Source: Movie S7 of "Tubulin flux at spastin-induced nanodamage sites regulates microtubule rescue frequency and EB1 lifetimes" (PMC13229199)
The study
The authors use purified proteins and cultured cells to study how spastin, an ATPase that cuts microtubules by pulling out tubulin subunits, affects the microtubule lattice and microtubule dynamics.

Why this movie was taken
It is the live-cell part of the work. Human U2OS cells carry EB1 tagged with mNeonGreen at its own gene (CRISPR knock-in); EB1 is a protein known to bind growing microtubule ends. Three conditions, left to right: no spastin overexpression; wild-type spastin-mCherry (about 2.1-fold over endogenous, doxycycline-inducible); K388R spastin-mCherry (about 2.8-fold), a disease mutant that binds microtubules but cannot sever. Top row: EB1 alone, inverted grey (dark = more EB1). Bottom row: merge of EB1 (yellow), spastin (magenta) and microtubules (cyan; the matching figure used 500 nM SiR-tubulin). The printed clock runs from 0 to 28 s over 18 frames, about 1.6 s apart if evenly spaced. Scale bar 5 µm.

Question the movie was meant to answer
Does overexpressing active or inactive spastin alter where EB1 is found on microtubules, how that changes over time, and how microtubules grow?

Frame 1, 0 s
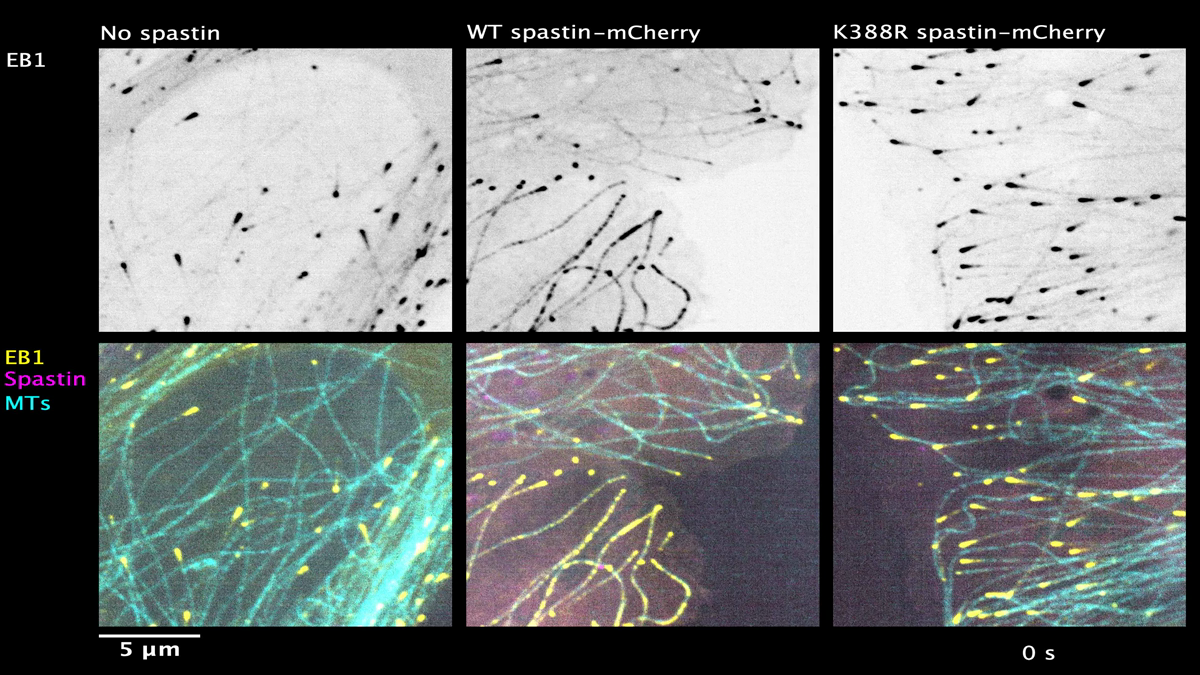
These U2OS cells maintain a microtubule network that constantly turns over. GTP-tubulin adds at growing plus ends and hydrolyses its GTP soon after, so EB1, which prefers the young GTP or GDP-Pi-like lattice, normally forms a short comet that fades toward the older GDP lattice. Spastin uses ATP to pull tubulin out of the shaft. In purified systems, GTP-tubulin can refill such damage, so the movie can test whether severing activity, rather than binding alone, creates EB1 sites away from the tips and alters growth.

Without added spastin, EB1 is mostly confined to compact comets, with long stretches of shaft almost bare. The K388R cell looks similar: its comets mostly have their heads toward the cell edge and tails toward the interior, as expected for plus ends growing outward, so mutant spastin has not visibly spread EB1 along shafts. With wild-type spastin, one group of microtubules near the cell margin carries EB1 in beads and near-continuous stretches for several micrometres, including around bends, whereas neighbouring microtubules carry only faint shaft signal plus tip comets. The effect is therefore uneven, perhaps because local or cell-to-cell spastin activity differs. Expression began before filming, so this is an established state; whether the shaft EB1 marks repaired lattice remains a guess.

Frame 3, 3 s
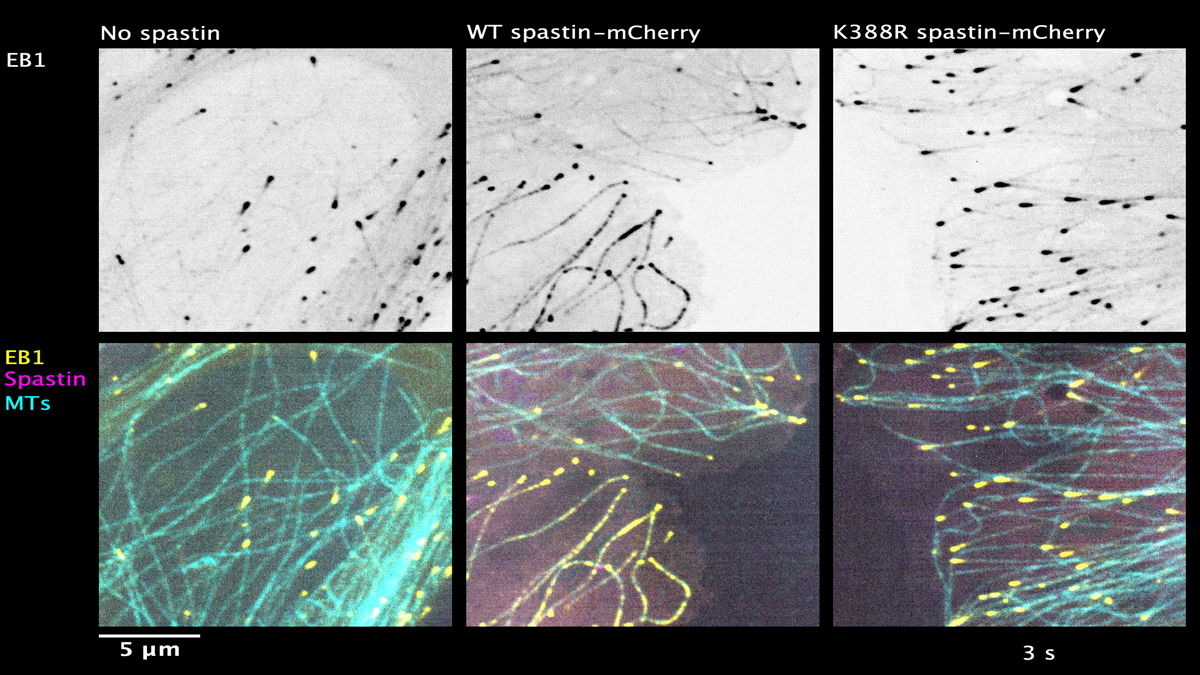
Microtubules in the no-spastin and K388R cells are adding tubulin at their plus ends, and their EB1 caps travel with them. The fastest control comets advance about 0.7 µm in 3 s (near 12–13 µm/min), and typical moving K388R comets about 0.5 µm, heading toward the cell margin. One K388R comet at the margin fades and disappears while its shaft stays visible, so that end probably paused or lost its cap.

In wild-type spastin, the shaft EB1 behaves differently: beads and continuous stretches keep nearly the same positions, including around the bends, and many end spots barely advance. Individual EB1 molecules stay bound for well under a second in other systems (PMC3368265), so the binding sites themselves probably persist or are renewed. Ongoing tubulin removal and GTP-tubulin refilling could do this, but EB1 also binds well to structurally disrupted lattice (PMC6742484), and fewer fast-growing ends might leave more EB1 free to bind shafts. Not every wild-type polymer is stable: a short isolated piece about 1 µm long, carrying EB1 and some tubulin signal near the margin, is already shortening from its interior-facing end. Three seconds is too short to call the slow ends permanently stalled.

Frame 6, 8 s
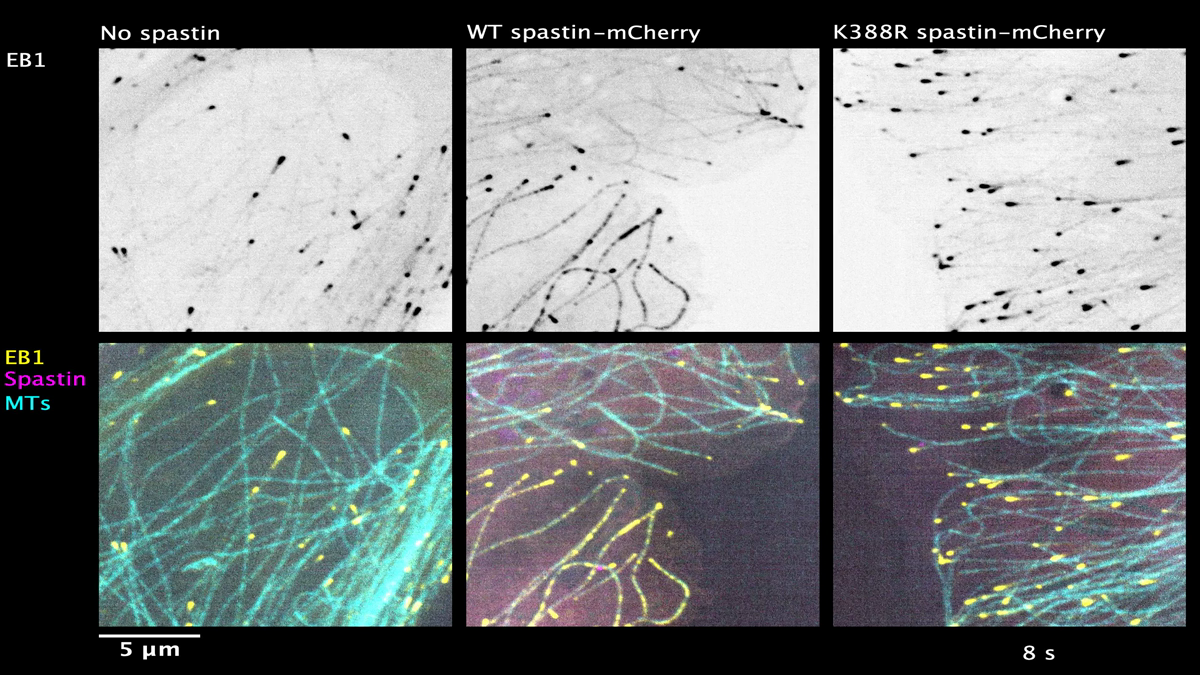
Without added spastin, EB1 follows each microtubule's own growth state. One isolated comet advances about 1 µm in 5 s (near 12 µm/min) and keeps a long tail. Its neighbour slows, loses its tail and shrinks, and another fades almost in place. EB1 dimming at slow ends fits a cap hydrolysed faster than new GTP-tubulin arrives, though leaving focus could also dim a spot. In the K388R cell, several comets advance 0.5–1 µm, some reaching the margin, and shafts remain nearly bare.

Wild-type spastin still leaves EB1 beads and stretches in place on the looped microtubules, and ends near this margin scarcely move. With EB1 exchanging quickly, five more seconds favour long-lived or continually renewed binding sites, probably through repair, over slowly travelling comets. Growth is not abolished: some ends advance about 0.3 µm, and one in the neighbouring lobe nearly 0.5 µm, still well below the fast control comet. Persistent shaft EB1 does not guarantee survival, because the short isolated piece keeps shortening and loses nearly half its EB1, as expected if tubulin loss outpaces any repair there.

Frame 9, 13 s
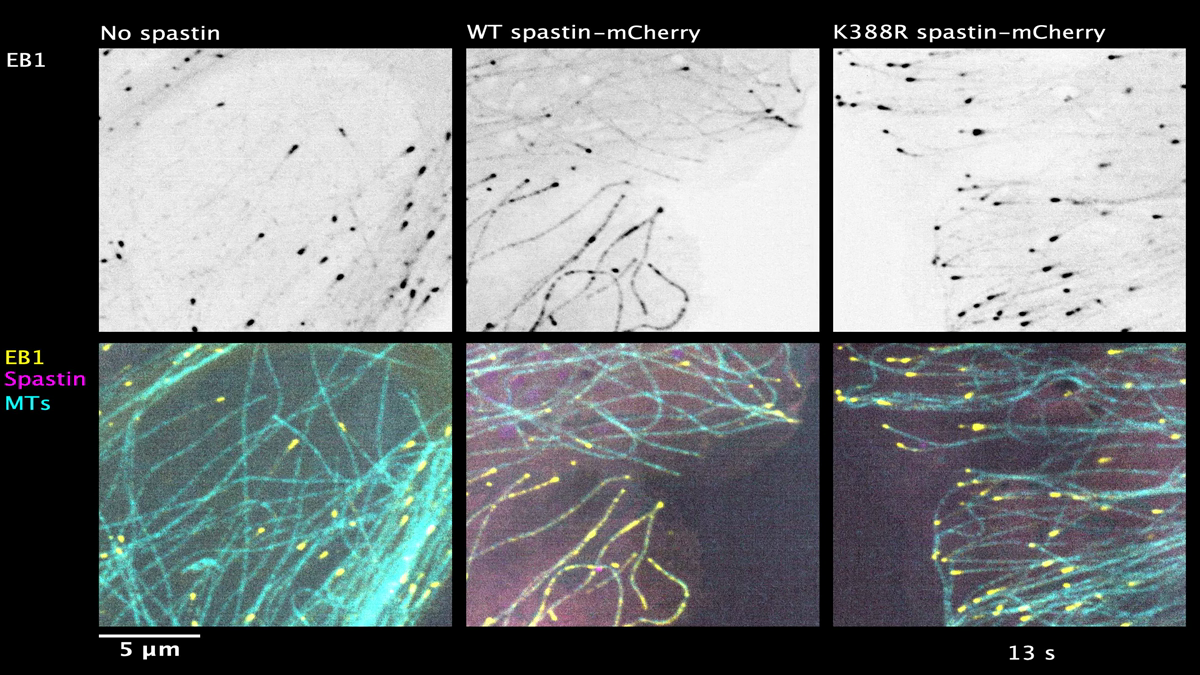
Wild-type spastin cells still hold EB1 on the same shafts after another 5 s, but some of those shafts are now losing polymer. One wavy shaft had reached the loop's inner end; a gap opens there at about 10 s and its interior-facing end draws back roughly 0.5 µm. A straight neighbour shortens from its interior end by a similar amount, tubulin and EB1 disappearing together, and the short isolated piece is almost gone. These are probably exposed minus ends. Severing could have made them, although no cut in a continuous shaft is seen happening. The loops keep their beaded pattern, while the densest straight stretch shrinks from about 1.2 to 0.8 µm, dimming at both flanks; site ageing could do this, with bleaching adding to it. A stationary wild-type end spot also loses its EB1.

Control microtubules keep growing individually. The isolated long-tailed comet advances about 0.8 µm (near 10 µm/min), while its slow neighbour dims further.

K388R microtubules also grow with bare shafts, but several change state. In one pair of comets, the trailing one advances about 0.5 µm while the leading one fades, probably as hydrolysis overtakes tubulin addition. One margin end loses EB1 and its shaft then appears about 1 µm shorter, suggesting catastrophe. Slow margin ends are therefore not unique to wild-type spastin; persistent shaft EB1 is the clearer difference.

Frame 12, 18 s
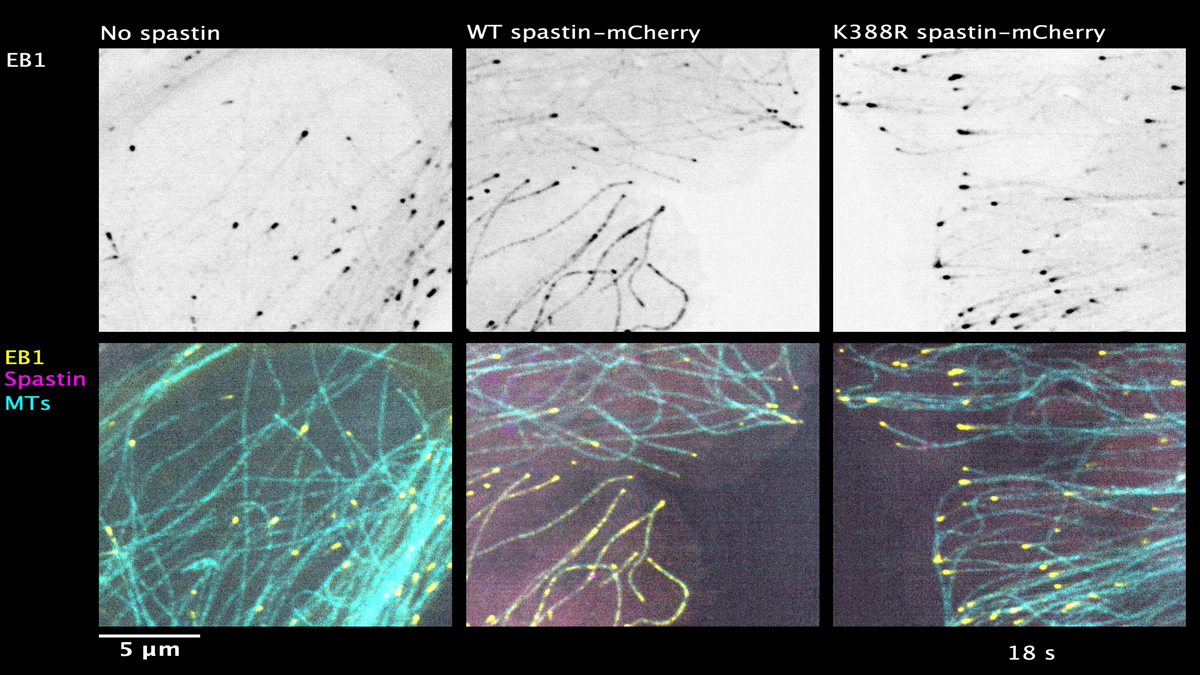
Wild-type spastin still keeps EB1 bound along the remaining looped and straight shafts, now for 18 s in all, many times longer than an EB1 molecule usually stays bound. Most beads gain or lose intensity without travelling, but a bright one on a straight shaft creeps about 0.2 µm toward the margin, perhaps a slow microtubule end bundled there. Two shafts keep retreating from their interior ends, by roughly 0.4 and 0.6 µm, and the short isolated piece is gone by 15 s, so tubulin loss and persistent EB1 sites coexist. A bright spastin-mCherry spot leaves a shaft crossing between 16 and 18 s and moves about 0.4 µm inward along a shaft; neither shaft breaks there, so it is probably a vesicle or cluster rather than a cut in progress. Diffuse spastin looks comparable in the adjacent lobe, possibly another cell, where shafts carry less EB1, so local dose does not obviously explain the difference.

Control microtubules keep switching states. The long-tailed comet advances about 0.9 µm (near 11 µm/min), while others shrink and dim as they slow. A new comet appears and then advances, through rescue, nucleation or entry into focus.

K388R comets still move toward the margin, one by about 0.7 µm, while shafts stay nearly bare. One margin end loses its EB1 at 15–16 s and regains it by 18 s in the same place, so a blocked end can cycle its cap.

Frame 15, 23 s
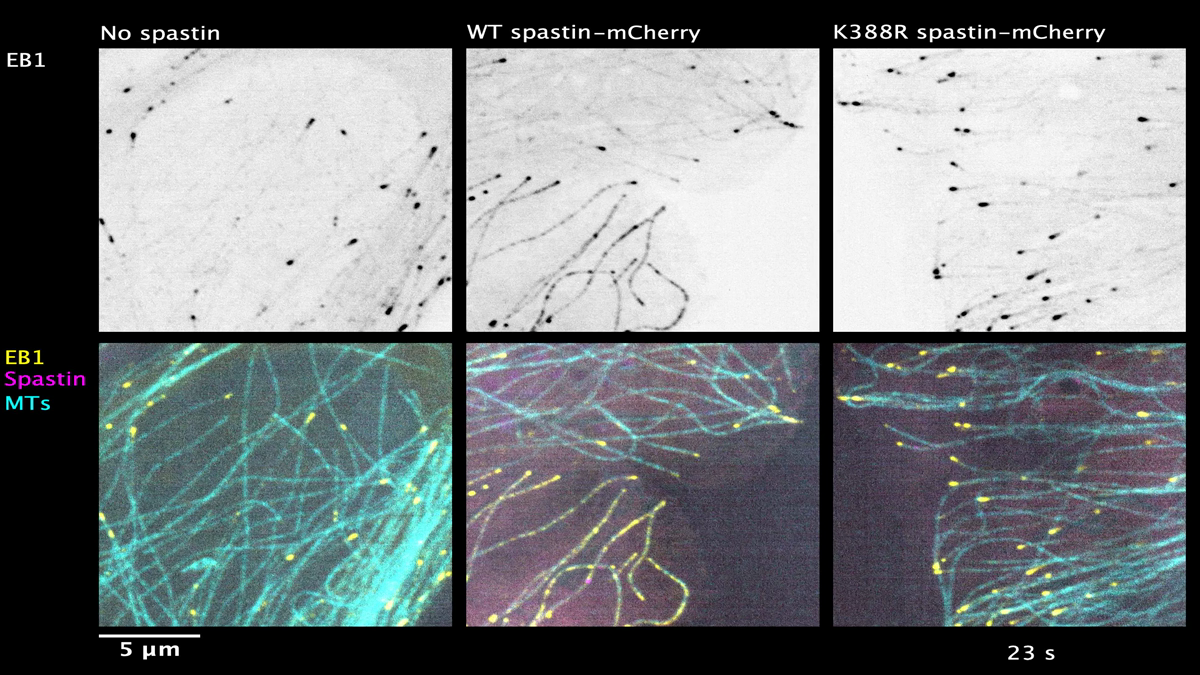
Wild-type spastin leaves EB1 on the same loops and straight shafts for 23 s now. Most beads dim or brighten in place, and the ends of this group advance by at most about 0.3 µm, so shaft sites are still probably being renewed while plus-end growth stays low. The dense straight stretch now breaks into separate beads. The shaft signal is weaker overall, but cytoplasmic EB1 dims in proportion, which points mainly to bleaching. One straight shaft shortens by another 0.6 µm or so from its interior end. The wavy shaft, however, almost stops retreating where its EB1 is densest. An EB1-rich, perhaps GTP-rich, patch might resist disassembly there, though one case cannot show it.

K388R microtubules keep a normal tip cycle on nearly bare shafts. One comet grows about 0.5 µm as it starts to follow the curve of the margin. Another advances about 0.5 µm, slows as it meets the edge and stays there as a compact spot. The stationary margin end that regained EB1 by 18 s keeps it until about 21 s, then loses it again within one frame, probably as hydrolysis consumes another short-lived cap; shrinkage is not clear.

Control comets behave similarly: the long-tailed one advances about 0.7 µm (near 8 µm/min), whereas two interior neighbours fade out.

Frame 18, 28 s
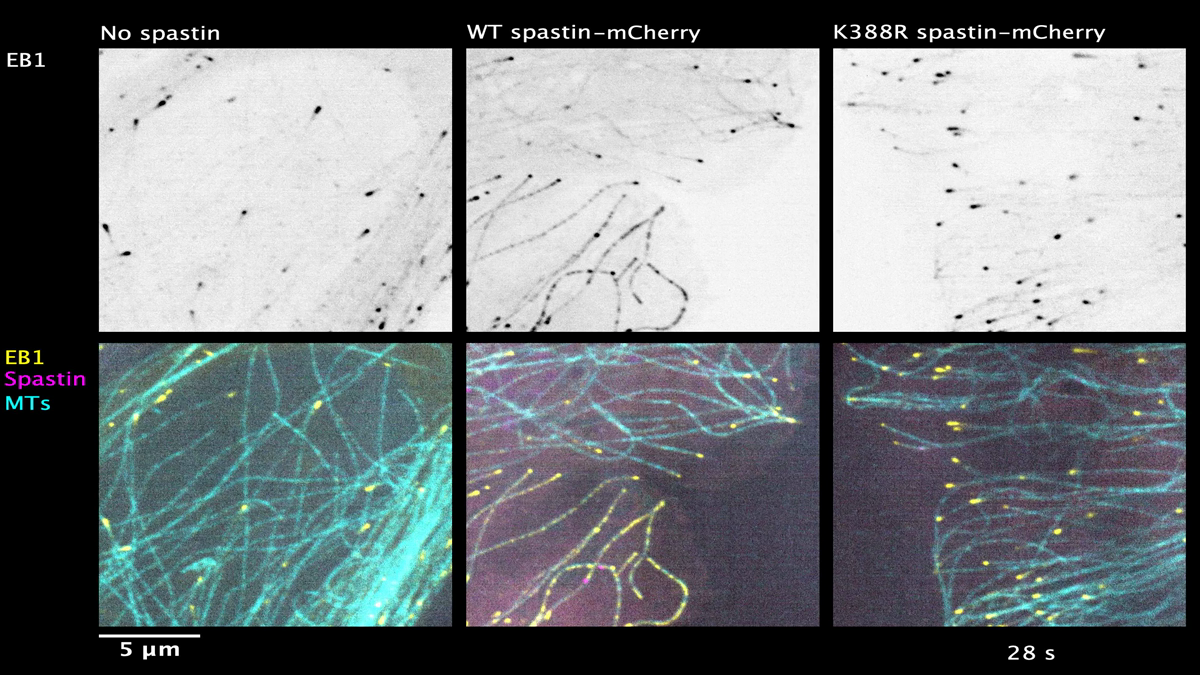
Wild-type spastin still holds EB1 along the loops and most straight shafts after the full 28 s. Beads vary in strength; one on a straight shaft brightens again from 26 s. It has crept about 0.5 µm toward the margin since the start, unlike the beads around it. Both shafts that had been shortening from their interior ends now nearly stop, one where it crosses another shaft, after losing about 2 µm since 8 s. The wavy shaft has lost about 1 µm. Repair or a protected end could halt the loss. Other coated shafts stay continuous, so spastin could be removing tubulin there that is replaced before a cut completes, while elsewhere loss has clearly won.

K388R microtubules lose EB1 at their margin ends: one cluster dims by 25 s and is nearly gone by 26 s, and another bundle's tips fade too. Their shafts remain visible, which suggests cap hydrolysis without immediate shrinkage. The stationary end that lost EB1 at 23 s regains it by 26 s at the same spot, probably a fresh burst of tubulin addition, and another comet advances about 0.4 µm.

Control microtubules add 0.7–0.8 µm at two comets (about 9 µm/min), while a neighbour's EB1 vanishes.

Overall, persistent shaft EB1 accompanies active spastin, not the mutant, despite its higher expression. This fits ATPase-driven lattice repair, although the movie shows EB1 rather than tubulin incorporation.

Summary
These microtubules grow by adding GTP-tubulin at plus ends, where EB1 marks the young lattice before hydrolysis turns it into older GDP lattice. Without added spastin, EB1 stays in tip comets. One long-tailed comet travels about 3 µm between 8 and 28 s (roughly 9–10 µm/min), while slowing neighbours dim or vanish. K388R microtubules behave similarly: comets grow toward the margin over nearly bare shafts. Some margin ends pause and lose EB1; one loses it at about 15 and 23 s and regains it within a few seconds each time, at the same spot.

Wild-type spastin produces a different state, already established at 0 s. In one lobe, EB1 coats looped and straight shafts in beads and stretches that persist through 28 s. Nearly all beads stay in place, although one creeps about 0.5 µm; the dense stretch shortens by 13 s and breaks into beads by about 20–23 s. Tracked ends advance only about 1.5–2.5 µm/min. Some coated polymer is also lost: a piece about 1 µm long disappears by 15 s, and two shafts shorten from their interior ends by about 1 and 2 µm between 8 and 25 s before nearly stopping. EB1 molecules exchange quickly, so the binding sites probably last or are renewed, perhaps as GTP-tubulin refills sites where spastin removed tubulin.

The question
The movie answers the location question clearly for these cells: active spastin accompanies EB1 along shafts, whereas K388R, despite higher expression, leaves it mainly at tips (compare 0, 13 and 28 s). On timing, the 0–28 s series shows shaft EB1 persisting in place while tip comets move or disappear. Shaft EB1 dims about as much as cytoplasmic EB1, so bleaching explains most of its dimming.

The growth question is partly answered. Ends move slowly in both wild-type lobes, including the one with little shaft EB1, while control and K388R comets advance several times faster. However, each condition shows one small field, ends differ, and expression began earlier. Repair is not seen directly. In the study's purified assay, EB1 gathers in spots along shafts when spastin is given with GTP-tubulin, whereas with GDP-tubulin microtubules break up without that build-up. This supports repair, but EB1 binding to damaged lattice (PMC6742484) or redistribution of free EB1 remains possible in cells.

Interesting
1. Shaft EB1 forms mostly fixed beads, even around bends. They could be discrete repair patches. I am confident of the pattern, not the cause. Pulse-labelled tubulin, GTP-tubulin antibody staining or correlative cryo-electron tomography could test whether beads match new or damaged lattice.

2. EB1-coated shafts lose tubulin from interior-facing ends, probably minus ends, and one nearly stops where its EB1 is densest. Severing may have exposed these ends, and EB1-rich patches may resist disassembly. Confidence is high that they shorten, low for either cause. A minus-end marker and faster tubulin imaging of many ends would help.

3. Nearly all visible microtubules in one wild-type lobe carry strong shaft EB1, but the adjacent lobe's carry little, although diffuse spastin looks similar in both and ends grow slowly in both. Local spastin level alone may not set shaft EB1, though the lobes may be separate cells with different damage histories or tubulin supply. Confidence is low to moderate. Titrating doxycycline and measuring spastin, free EB1 and shaft EB1 per cell would test this.

